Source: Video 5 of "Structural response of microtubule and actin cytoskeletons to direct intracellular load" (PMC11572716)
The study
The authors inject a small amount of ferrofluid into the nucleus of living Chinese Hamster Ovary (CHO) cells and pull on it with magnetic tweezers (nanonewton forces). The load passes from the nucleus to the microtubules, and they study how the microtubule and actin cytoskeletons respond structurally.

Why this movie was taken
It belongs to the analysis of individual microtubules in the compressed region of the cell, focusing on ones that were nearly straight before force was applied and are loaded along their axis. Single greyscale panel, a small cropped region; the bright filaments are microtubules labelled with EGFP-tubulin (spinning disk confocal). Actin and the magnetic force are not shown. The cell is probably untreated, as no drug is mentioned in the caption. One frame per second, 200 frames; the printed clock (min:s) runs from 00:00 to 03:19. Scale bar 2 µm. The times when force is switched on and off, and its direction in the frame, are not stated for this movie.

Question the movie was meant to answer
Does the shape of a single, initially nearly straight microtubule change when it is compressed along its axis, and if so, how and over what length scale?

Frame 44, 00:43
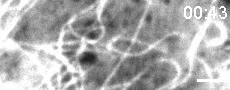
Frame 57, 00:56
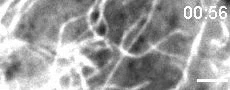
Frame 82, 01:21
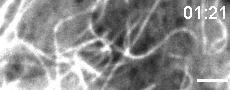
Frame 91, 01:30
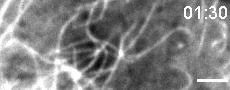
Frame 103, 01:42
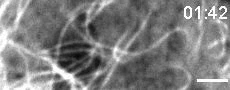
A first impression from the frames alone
The near end of the compressed filament seems to fold into a tight hairpin running back along the oblique microtubule, so continuity through the crossing is uncertain. Seen: the lens's near end rounds off at 00:43. By 00:51-01:02 a strand turns up from that bend and lies beside the oblique microtubule. A short upright stub remains at the crossing through 01:25 and a small loop until about 01:55-01:59, after which a smooth line passes through. Inference: the S-shaped filament may end in a sharp fold or free end instead of continuing to the near side. Two filaments could then look like one both when buckled and when recovered. If it is one filament, it survived a bend of sub-micrometre radius and straightened, which is notable for lattice integrity.

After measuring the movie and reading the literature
Model buckled microtubule is partly several overlapping microtubules
In the paper's one movie of a single microtubule buckling under load, part of the curve is probably two or more overlapping microtubules, one apparently bent back like a hairpin, and that one shortened and faded after release instead of straightening.

Three things could not be tested: whether the folded strand is one continuous polymer (no lattice marks), what removes it after release, and whether this repeats (one cell, one load cycle; 0 of 3 other movies opened are informative).

The structure the first reader described is there. After force comes on at about frame 21 two lines open into a lens; by frames 50-56 its lower arm, near tip and an upright strand beside the oblique microtubule look like one smooth U. Traced along the ridge it turns through about 155-165 degrees with a tightest radius of about 0.4-0.55 um.

Its meaning differs from one filament surviving a hairpin. Late in load the middle of the S is brighter than its right part by more than 1.5-fold in 26 of 26 frames (median 3.4); from frame 95 on in 0 of 36. The right part stays steady through release, so general defocus is not the cause. After release the thick line separates near the crossing into a strand running straight through and a loop about 0.5 um below: two peaks in 28 of 57 column-frames against 1 of 39 under load. The control columns are not clean, with 13 of 57 on the right part. The upright strand then shortens at about 0.08 um/s and the other limb retreats toward the bend. The loop does not open. The line seen at recovery is most simply the other filament, which can be followed to the near side from frame 54.

Some measurements go against a tidy two-filament account. A ratio of 3.4 exceeds two equal strands, the separated strands add up to less than the loaded line, and the upright strand itself looks double in frames 70-86. A third strand, or separate ends meeting at the crossing, remains possible. The middle was somewhat brighter even in frames 28-46 (median 1.27), so some overlap may predate the fold.

So the reader is right that several filaments look like one when buckled; that the S-filament itself folded and straightened is not supported. The paper traces one contour straight through and I found no mention of a second strand. That route matches the through filament, so higher-order buckling as such is not challenged; the mechanics of this one example may be those of a local bundle. Separately, the Fig 3c panel marked 13 sec looks like a post-release frame.

Published breaking curvatures in cells are 1.4-1.5 per um with wide spread, so a bend near 2 per um for about 50 s is a modest single case.

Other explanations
(a) One filament, hairpinned and then recovered: 0.08. FOR: under load the U looks smooth. AGAINST: brightness step 26/26 frames, separation, and both limbs shortening rather than one lengthening.
(b) Two or more filaments, with the upright and S strands being separate ends meeting at the crossing: 0.35. FOR: bright node at the crossing, frames 64-94; excess brightness; doubled upright strand. AGAINST: at frames 97-104 the loop is traced as a rounded contour clear of T, radius about 0.45-0.48 um.
(c) One continuous S with an unrelated upright strand at another depth: 0.05. AGAINST: step and separation.
(d) Focus change or display: 0.07 as the whole account. FOR: frame-difference jump and brief dip of the oblique at release. AGAINST: right S steady. A local change of depth of H alone is not excluded.
(e) H leaves by sliding or out of plane rather than depolymerising: not excluded.

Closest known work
Nearest opened: PMC9719553, breaking rate rising exponentially with curvature in gliding assays; it cites breaking in cells at 1.4 +/- 0.3 /um (7 events) and 1.5 +/- 1.0 /um (24 events) and in vitro breaking beginning at radius 0.35 um. Same: tight bends of microtubules. Differs: here bending follows a controlled load on the nucleus, and no break is seen at the bend. Left as new: one example of a fold-like bend of about 1.8-2.6 /um over about 50 s beside a neighbour that straightens, plus the overlap in the published example.
PMC13159159 (opened): kinesin-driven buckling damages lattices and cell factors prolong survival; motor-driven, not imposed load.
PMC11572716 (source, opened): same filament, treated as single.
Abstract only: PMC3187798 (higher-mode buckling), PMC6053307 (softening under bending). Search covers open papers only.

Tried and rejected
Two scripts failed and were rewritten. Absolute filament counts were dropped: single-strand values scatter (right S 0.3-1.3x the oblique). Two-peak counting has an unclean control (13/57 right S, 14/48 late mid-S), so it supports rather than proves the separation. My earlier statement that the x=160 control has no split is narrowed accordingly. The link's brightness does not give a count. Fold length was not used because endpoints were set by hand. The lens's upper arm develops a gap beside the fold from frames 50-52 and its free end recedes about 0.08 um/s in frames 74-86; breakage there cannot be told from an existing dynamic end. Not runnable here: raw z-stacks, lattice marks, repeat cells.

